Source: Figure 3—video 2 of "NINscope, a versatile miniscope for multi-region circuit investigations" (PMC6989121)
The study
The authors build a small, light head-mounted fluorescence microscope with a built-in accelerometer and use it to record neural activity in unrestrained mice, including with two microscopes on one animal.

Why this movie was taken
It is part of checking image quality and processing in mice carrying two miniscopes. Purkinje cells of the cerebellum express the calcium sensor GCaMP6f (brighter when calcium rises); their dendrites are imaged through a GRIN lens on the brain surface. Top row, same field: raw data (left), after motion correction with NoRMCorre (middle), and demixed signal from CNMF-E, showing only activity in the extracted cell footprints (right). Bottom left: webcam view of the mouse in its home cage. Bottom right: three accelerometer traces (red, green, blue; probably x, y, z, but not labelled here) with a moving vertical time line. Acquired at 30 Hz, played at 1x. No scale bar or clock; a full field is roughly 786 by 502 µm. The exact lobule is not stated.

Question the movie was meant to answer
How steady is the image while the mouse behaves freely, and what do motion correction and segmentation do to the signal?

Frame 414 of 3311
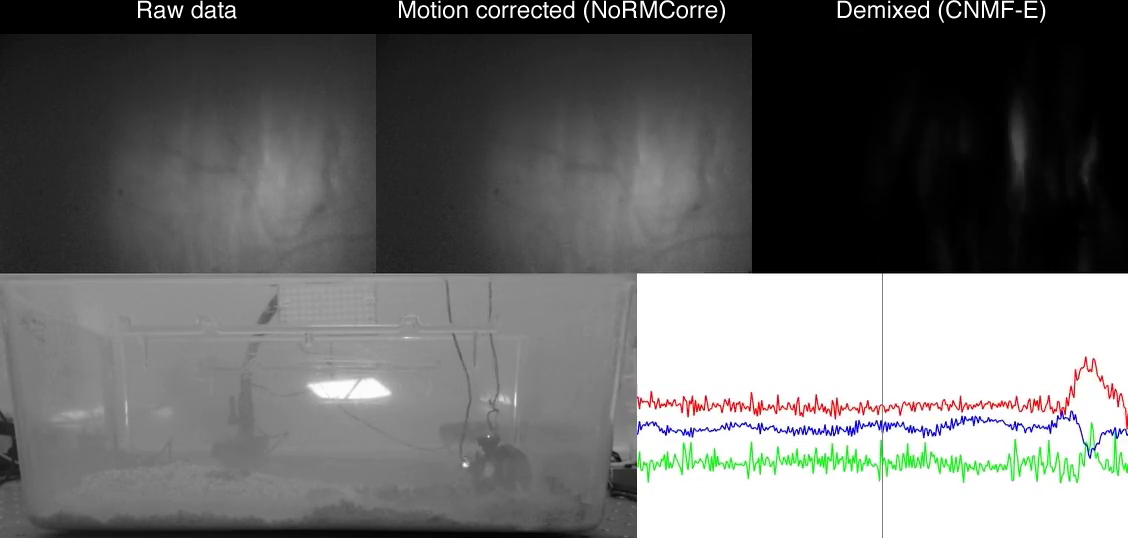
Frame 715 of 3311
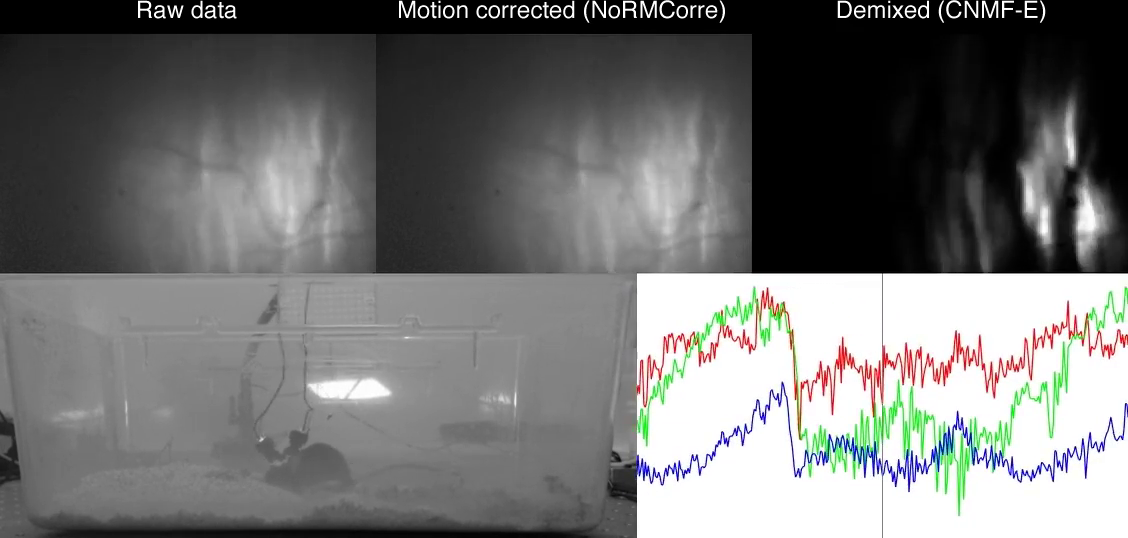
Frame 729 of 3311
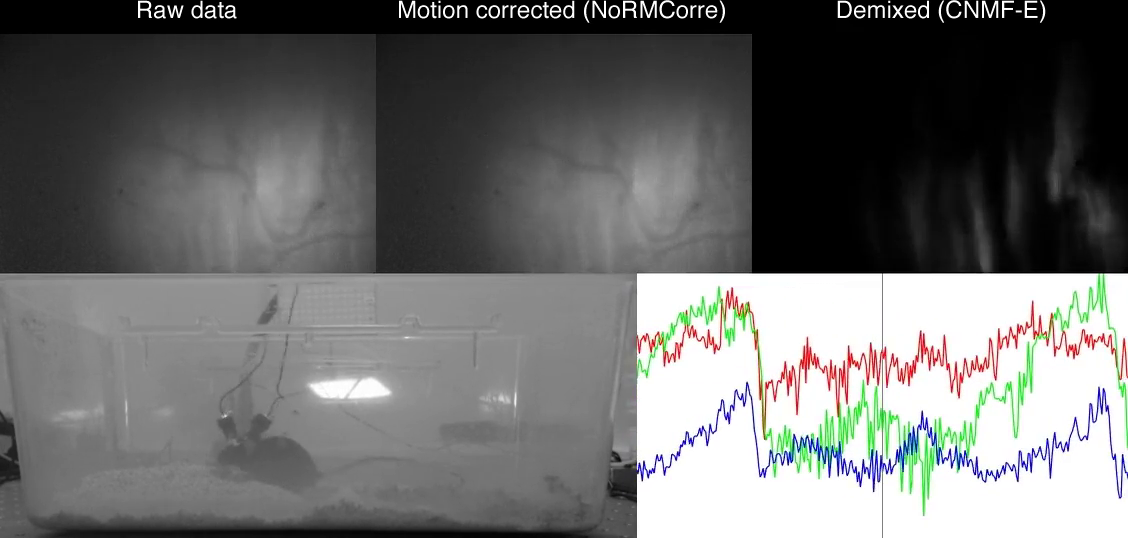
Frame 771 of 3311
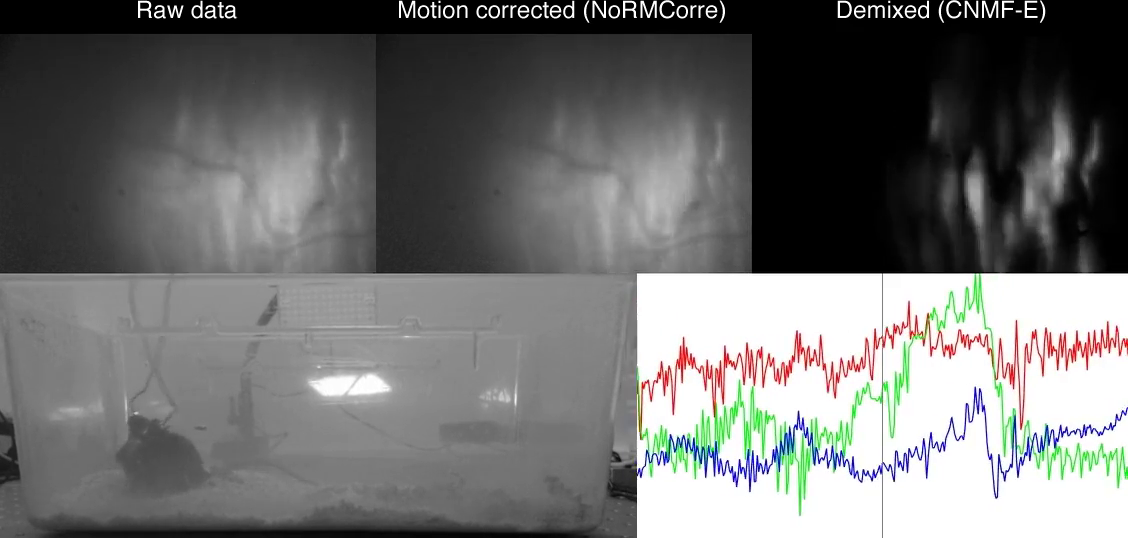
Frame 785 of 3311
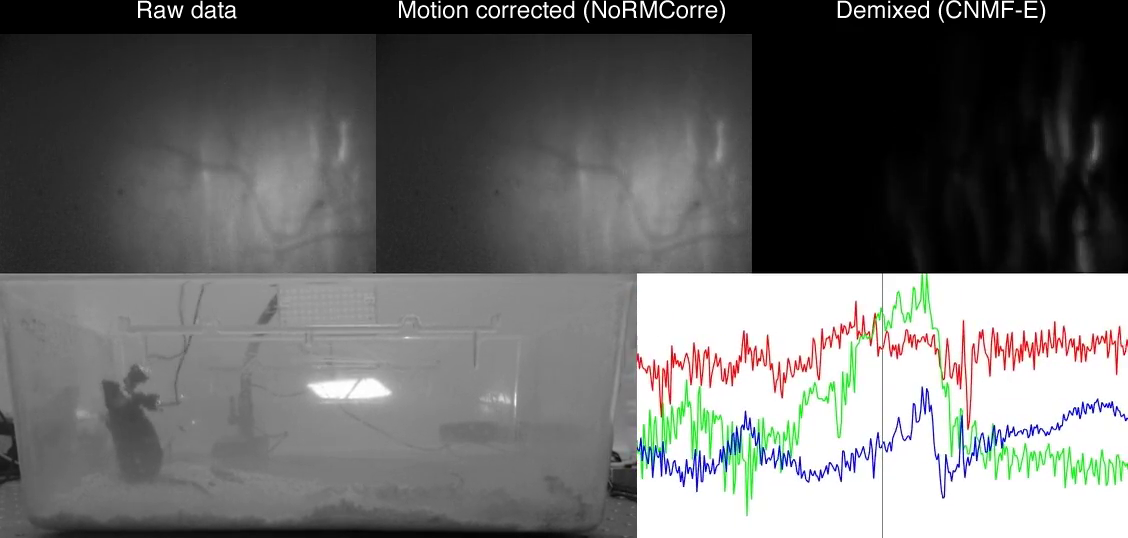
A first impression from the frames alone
Parts of one dendritic band flare separately along its length. Seen: bands do not always light end to end. In the cluster, only a short piece away from the webcam panel is bright at frames 284 and 2361. At 850 and 890 the bright part of neighbouring bands lies farther along them, and at 661 and 2266 near and far pieces are lit together. Some pieces end abruptly. Established: Purkinje trees are flat in the sagittal plane, typically 100-200 µm across, and cells in one sagittal strip often share olivary input. Inference: taking the field as 786 µm wide, I estimate the shortest pieces at roughly 100-150 µm, about one tree. The cluster may therefore be a row of Purkinje cells that is sometimes recruited whole and sometimes cell by cell, so synchrony along a strip would vary from moment to moment. Alternatives: a vessel shadow may cut the band, or CNMF-E may split one footprint. Local calcium entry within one tree is also possible but cannot be separated here.

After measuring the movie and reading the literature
Cells lined up end-to-end flash partly independently
Bright stripes in the mouse cerebellum that look like one long band are rows of pieces about 0.1 mm long, roughly the reach of one Purkinje cell's dendrites, and neighbouring pieces in a row often flash separately, though together a little more often than chance.

What cannot be settled comes first. Single Purkinje trees cannot be identified in this one-photon movie, so "one piece, one cell" is an inference from size. A change of coupling from moment to moment is not shown.

The observation holds. At all six named moments the short pieces are in the motion-corrected picture before demixing. I drew units on one half of the movie and tested them on the other. The two ends of a unit correlate at about 0.73, in-line neighbours at 0.16 and 0.03, and 40 of 43 and 60 of 64 in-line pairs lie below the within-unit 10th percentile. Distances differ between those groups; for facing ends close together the contrast is weaker, 0.44 against 0.72. Fixed boxes at three breaks gave -0.03, -0.01 and 0.25, against 0.68 and 0.82 inside two pieces. Motion is small, and the sharpest break is also in the raw panel. That break lies on a vessel, but a shadow alone would leave both sides rising together, and unit ends in general meet vessels at the chance rate.

The pieces are about 100-130 µm long, and the paper gives up to ~150 µm for a dendritic tree. The plain reading is a row of trees, each with its own climbing fibre. Units are wider than one tree, so a few overlapping trees or blur are included. Split signalling within one tree remains possible, for example at x257.

Rows do share something. Outside the busiest moments, in-line units are co-active in 14.5% of events against 10.2% by a matched shift, while far pairs show no excess. At equal separation, in-line pairs exceed pairs across rows in 6 of 6 held-out folds from three movies, though intervals are clearly apart in only three. This reverses my first report. The coupling is weak: 19 of 58 in-line pairs pass a 99% shift test, and the interval of the median includes zero. Fixed weak sharing explains whole and partial flashes without changing synchrony. Movement made no detectable difference (p=0.28).

Partly independent dendrites with variable co-activation are known from awake mice, and sharing along a row is what branching olivary axons predict. The end-to-end measurement is a modest addition. Two-photon imaging with distance-matched pairs along and across rows would decide it.

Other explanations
1. CNMF-E splitting a footprint: about 2%. Pieces separate in corrected and raw data.

2. Vessel shadow: about 3% as the general cause. A fixed shadow should leave both sides rising together, but r=-0.01 across the sharpest vessel cut (1 cut tested). Of 110 unit ends 35% lie on vessels, 31±4% by chance. For: brightness dips about 14% at that cut, so the vessel may sharpen that edge.

3. Local calcium or several climbing fibres in one tree: about 7% for a given piece, not testable here. Best candidate x257: overlapping units with r=0.53, ends r=0.25. Their joint span of ~190 µm exceeds one usual tree, so two overlapping trees fit as well.

4. Motion or focus: about 1%; residual ~0.15 px against pieces ~50 px long. Focus was not measured separately.

5. Movement-dependent coupling along the row: tested, not found. Move minus quiet thirds of webcam motion: +0.042, p=0.28 in line; -0.002, p=0.90 side by side. The motion measure is crude, so a small effect is not excluded.

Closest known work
Nearest opened: PMC3411825 (2012): awake two-photon imaging of Purkinje dendrites, lobule IV/V; whole-dendrite transients, partly independent, pair correlation falling with mediolateral distance and rising in locomotion. Differs: ~64 µm parasagittal field, so no end-to-end neighbours; I find no movement effect.
PMC3747314 (opened): separate transients with only occasional synchrony between neighbouring dendrites; states that one olivary axon branches into about 7 climbing fibres along the rostrocaudal axis, which predicts sharing along a row. 
PMC6844646 (opened): climbing-fibre signals by module and mediolateral position; passages read give no along-row coupling.
PMC11999696 (opened): cites Busch and Hansel 2023 for independent compartments in multi-innervated trees (rival 3).
Not available: PMC3810311, PMC2783593.
Left as new: only the end-to-end comparison in freely moving mice, in three movies.

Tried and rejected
My first report proposed that end-to-end trees share less than side-by-side trees. The distance-matched test reversed it: 0.06 in line against -0.08 across (n=58, 174). Withdrawn.
I also said the in-line excess vanishes outside busy frames (0.145 v 0.157). That baseline was not rate-matched; matched, the excess is present (0.145 v 0.102). Withdrawn.
The earlier p=1.5e-8 for facing halves is dropped: units were grown by correlation on the same frames.
The 9% saturation figure covered text and trace areas; corrected above.
Not supported: vessel ends as the general cause; movement-dependent coupling; population activity following webcam motion, r=0.01. A 12-px background pushes side-by-side pairs to -0.25 by removing neighbours, so a wider one was used.

